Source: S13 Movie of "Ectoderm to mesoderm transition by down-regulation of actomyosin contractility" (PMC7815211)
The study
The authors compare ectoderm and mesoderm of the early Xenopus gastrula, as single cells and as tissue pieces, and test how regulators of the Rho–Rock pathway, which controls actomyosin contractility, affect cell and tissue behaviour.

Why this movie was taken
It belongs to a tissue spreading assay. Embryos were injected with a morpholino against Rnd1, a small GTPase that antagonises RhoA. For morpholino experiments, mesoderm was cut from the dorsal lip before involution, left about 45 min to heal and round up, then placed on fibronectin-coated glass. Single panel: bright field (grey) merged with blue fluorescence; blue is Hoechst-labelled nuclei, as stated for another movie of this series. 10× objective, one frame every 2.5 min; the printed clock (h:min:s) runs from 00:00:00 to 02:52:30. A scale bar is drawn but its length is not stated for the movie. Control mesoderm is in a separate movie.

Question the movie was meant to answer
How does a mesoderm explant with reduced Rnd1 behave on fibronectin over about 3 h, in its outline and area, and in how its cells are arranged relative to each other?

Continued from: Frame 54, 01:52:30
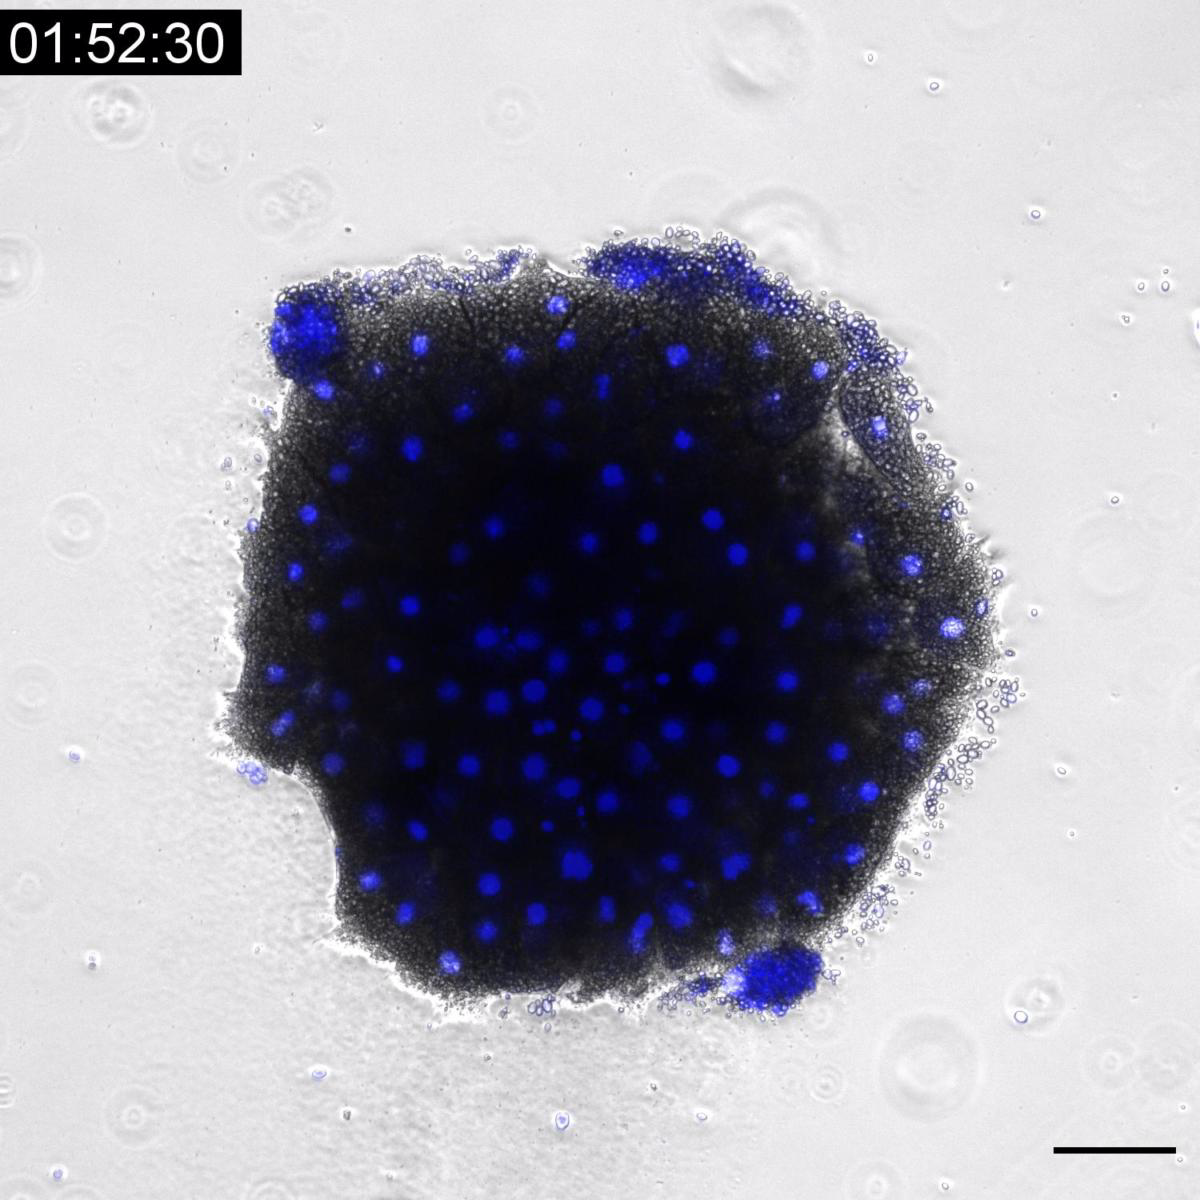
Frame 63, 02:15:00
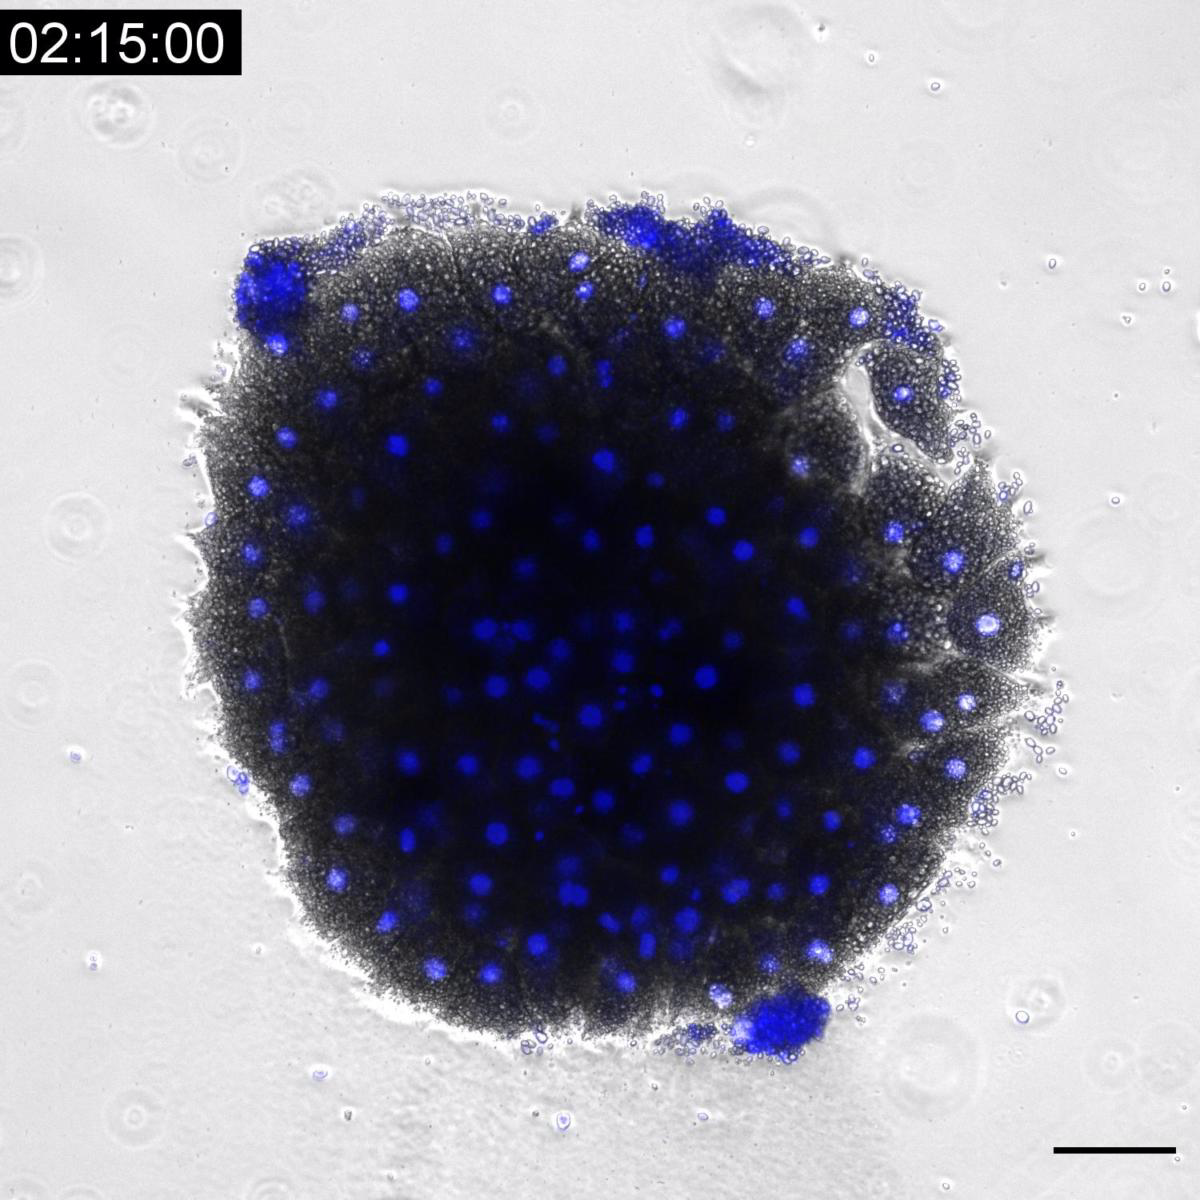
The explant goes on spreading from its rim, its footprint growing by about a fifth, and cells at the upper right margin are now separating. The thin stretch behind the elongated marginal cell brightens by about 02:00 but still carries yolk texture; from about 02:10 a patch of apparently bare substrate opens within it. The marginal cell stays joined to neighbours beyond the ends of the gap, and bright fissures appear between nearby cells. Traction is probably outpacing cadherin adhesion locally, though whether Rnd1 loss causes this needs the control.

The lower-left flank briefly recoils. Between 01:55 and 01:57, within one frame interval, the thin margin on both sides of the concave arc snaps inward, carrying its nuclei back and leaving short retraction points; by 02:00 the arc has nearly straightened. The retreat uncovers the debris cluster long stuck to the glass, which the front had just reached. Such rapid shortening suggests tension released as adhesions gave way. From about 02:02 the cells advance again along a broad, rounded front, and by 02:07 they have regained the lost ground.

Marginal nuclei move outward while central nuclei barely shift, and most tracked neighbours stay together, so cohesion persists away from the fissures.

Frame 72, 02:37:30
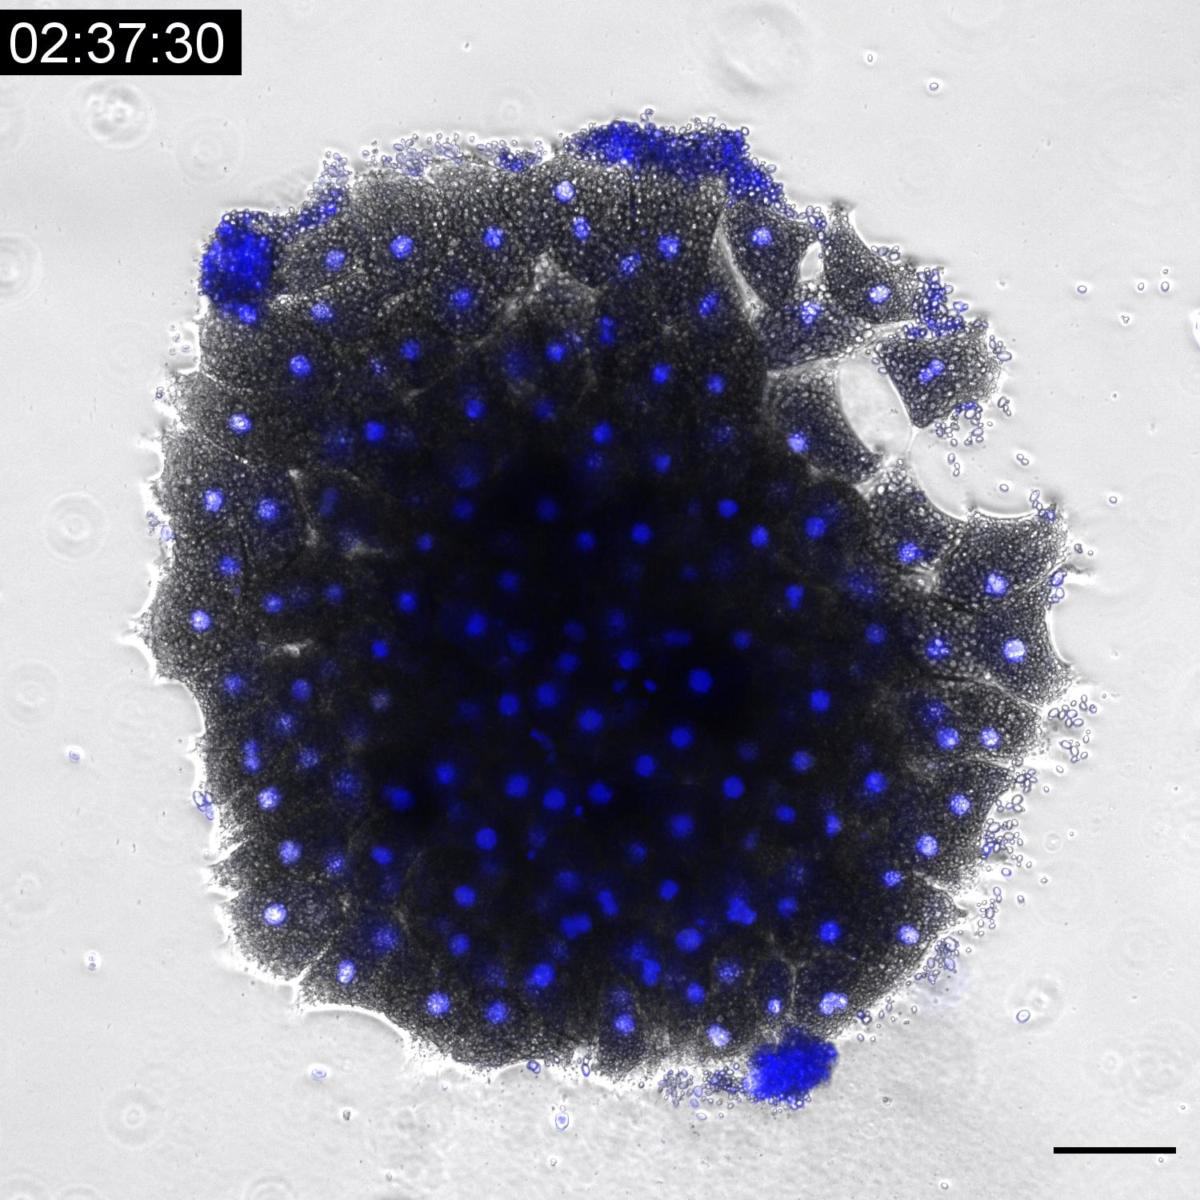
Cells part further at the upper right while the rim elsewhere keeps crawling outward as a sheet, adding about a fifth to the footprint. At the right margin, the last contact at the outer end of the gap gives way at about 02:25, turning the gap into a deep bay. The cells flanking it move apart, and by 02:37 only fine strands tie the marginal cell to those behind it, although it stays joined to its upper neighbours. A second hole opens nearby by about 02:35, beside a slit that is still bridged by thin tissue.

Angular bright patches and seams also appear well behind the upper edge from about 02:17 and behind the left edge from about 02:30. The upper patch is packed with yolk granules and widens, with a faint nucleus beginning to show beside it, so it is probably a thin stretch of cell and not a gap. A deeper cell may be entering the layer next to the substrate there, or may just be uncovered as its neighbours spread. Marginal nuclei travel outward while central nuclei barely shift, so stretch concentrates in this outer zone. Rim traction and cell contractility probably overload cadherin contacts at the upper right; attributing this to Rnd1 loss needs the control.

At the lower left, a concave arc re-forms by 02:30 between advancing cells, suggesting that edge is again under tension.

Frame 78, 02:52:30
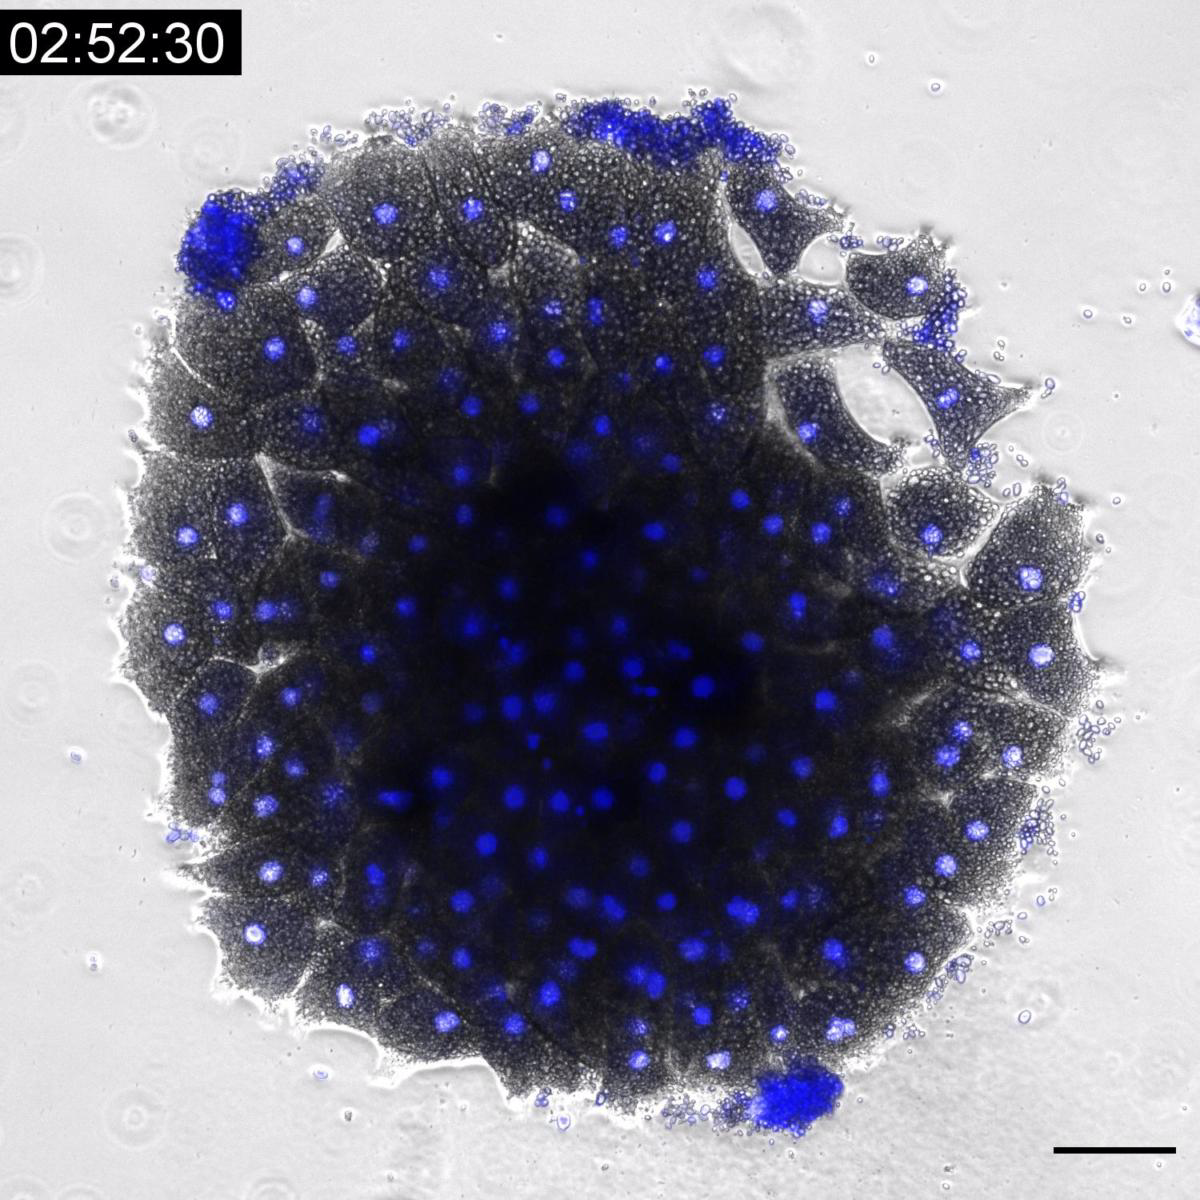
The explant is still spreading at the end. Its upper right zone has become a network of loosely joined cells, while the rest of the rim remains a continuous sheet. The footprint grows by about another 10%, with marginal nuclei moving outward and central ones nearly still. At the upper right, the second hole widens and the slit opens through by about 02:42, then narrows again after about 02:47, leaving tapered cells joined by narrow contacts. New bright clefts outline a rounded cell below the main gap. Separation is not one-way: the partly detached marginal cell extends a pointed process outward and another back toward the cells behind it, so that from about 02:45 the main gap is closed off from the bay and begins to shrink.

Seams now outline whole cells across the upper and left zones, but no broad bare substrate opens there. Behind the upper edge, two small angular cell faces come into view between larger neighbours as nuclei that had been faint become distinct. These may be deeper cells inserting into the layer next to the substrate, or cells uncovered as that layer thins. At the lower left, the concave arc breaks into shorter spans around a new corner after about 02:47, probably a new adhesion.

Overall, Rnd1-depleted mesoderm rounds up, then spreads with little visible exchange of neighbours, and loses cohesion at one part of its rim. Excess Rho contractility straining cadherin contacts would fit. In Xenopus embryos, however, Rnd1 also carries the signal by which FLRT3 and Unc5B weaken cadherin adhesion (PMC2683942), so its loss could equally be expected to tighten contacts.

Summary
Tissue spreads on fibronectin when integrin-based traction at its margin exceeds the cortical tension and cadherin adhesion that keep it compact. This Rnd1-depleted mesoderm explant first rounded up: by 00:45 its bulging cells had been drawn into a smooth dome, with little or no net gain in footprint and one flank withdrawn. From about 00:50 ragged protrusions gripped the substrate unevenly. One flank recoiled at 00:55–01:00, leaving a small yolk-filled cell fragment that the front met again at about 01:32. From about 01:10 most of the margin advanced and thinned until yolk and individual cells became visible. By 02:52 the footprint was roughly three times its starting size, although the centre remained thick. Marginal nuclei moved far outward while central ones barely shifted, so spreading was probably driven mainly by rim traction. The lower-left edge recoiled within one frame at about 01:55, suggesting tension released as adhesions failed, and regained the ground by about 02:07. From about 01:52 cells on the upper right began to separate; bare gaps were clear from about 02:10. By 02:52 tapered cells there were joined by narrow contacts, while the main gap had begun to close and the rest of the rim remained a sheet.

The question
After a compact phase (00:00–00:45), Rnd1-depleted mesoderm spreads about threefold by 02:52, so depletion does not abolish spreading. In the control movie, a smaller mesoderm explant also rounds up, starts spreading at about 40 min and reaches 1.9 times its starting area by 01:30, against 1.5 times here. It then stalls at about 2.2 times through repeated abrupt retractions and ends near 1.8. The depleted explant is therefore slower at first but goes further. Its nuclei mostly keep their neighbours (85–90% of nearest neighbours over each 22 minutes), suggesting coherent deformation; denser nuclei in the control prevent a firm comparison. The number of visible nuclei rose about 2.5-fold by 02:37, nearly in step with the footprint, so a fixed set of visible cells was not simply stretched. Deeper cells exposed by thinning and cells intercalating radially would look alike; small cell faces emerging between neighbours (02:37–02:52) fit either. Open gaps inside the rim occur here and not in the control, but this explant is larger and spreads further, and each condition is one explant. Excess contractility fits the gaps. The known role of Rnd1 in weakening cadherin adhesion (PMC2683942) would predict tighter contacts after its loss.

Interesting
1. Spreading starts late, after 45–50 minutes of rounding, and the control lags by a similar 40 minutes. The lag is therefore probably general, set by rounding after dissection or by building adhesions, and not mainly by extra tension. Imaging integrin adhesions and myosin in control and depleted explants, with and without Rock inhibitor, would test this.

2. The lower-left edge repeatedly forms concave arcs between corners, recoils, and later advances. A contractile actomyosin cable between adhesions could explain this; I am moderately confident of tension, less of a cable. Control mesoderm recoils too, losing about a tenth of its area within a frame at 01:45, 02:07 and 02:25, whereas the largest recoil here costs about 2%. Recoil is thus not a mark of Rnd1 loss. Laser cuts with measured recoil, plus live actin and myosin imaging, would distinguish a cable from slow local protrusion.

3. Open gaps cluster at the upper right, near granular, strongly Hoechst-stained material that is probably damaged cells carried along by the front. Dissection damage might weaken contacts there, or that side may come from a less cohesive region of the dorsal lip. Localisation is clear, but this is one explant. Marking explant orientation, staining for cell death, and mapping gaps across many explants would separate these.

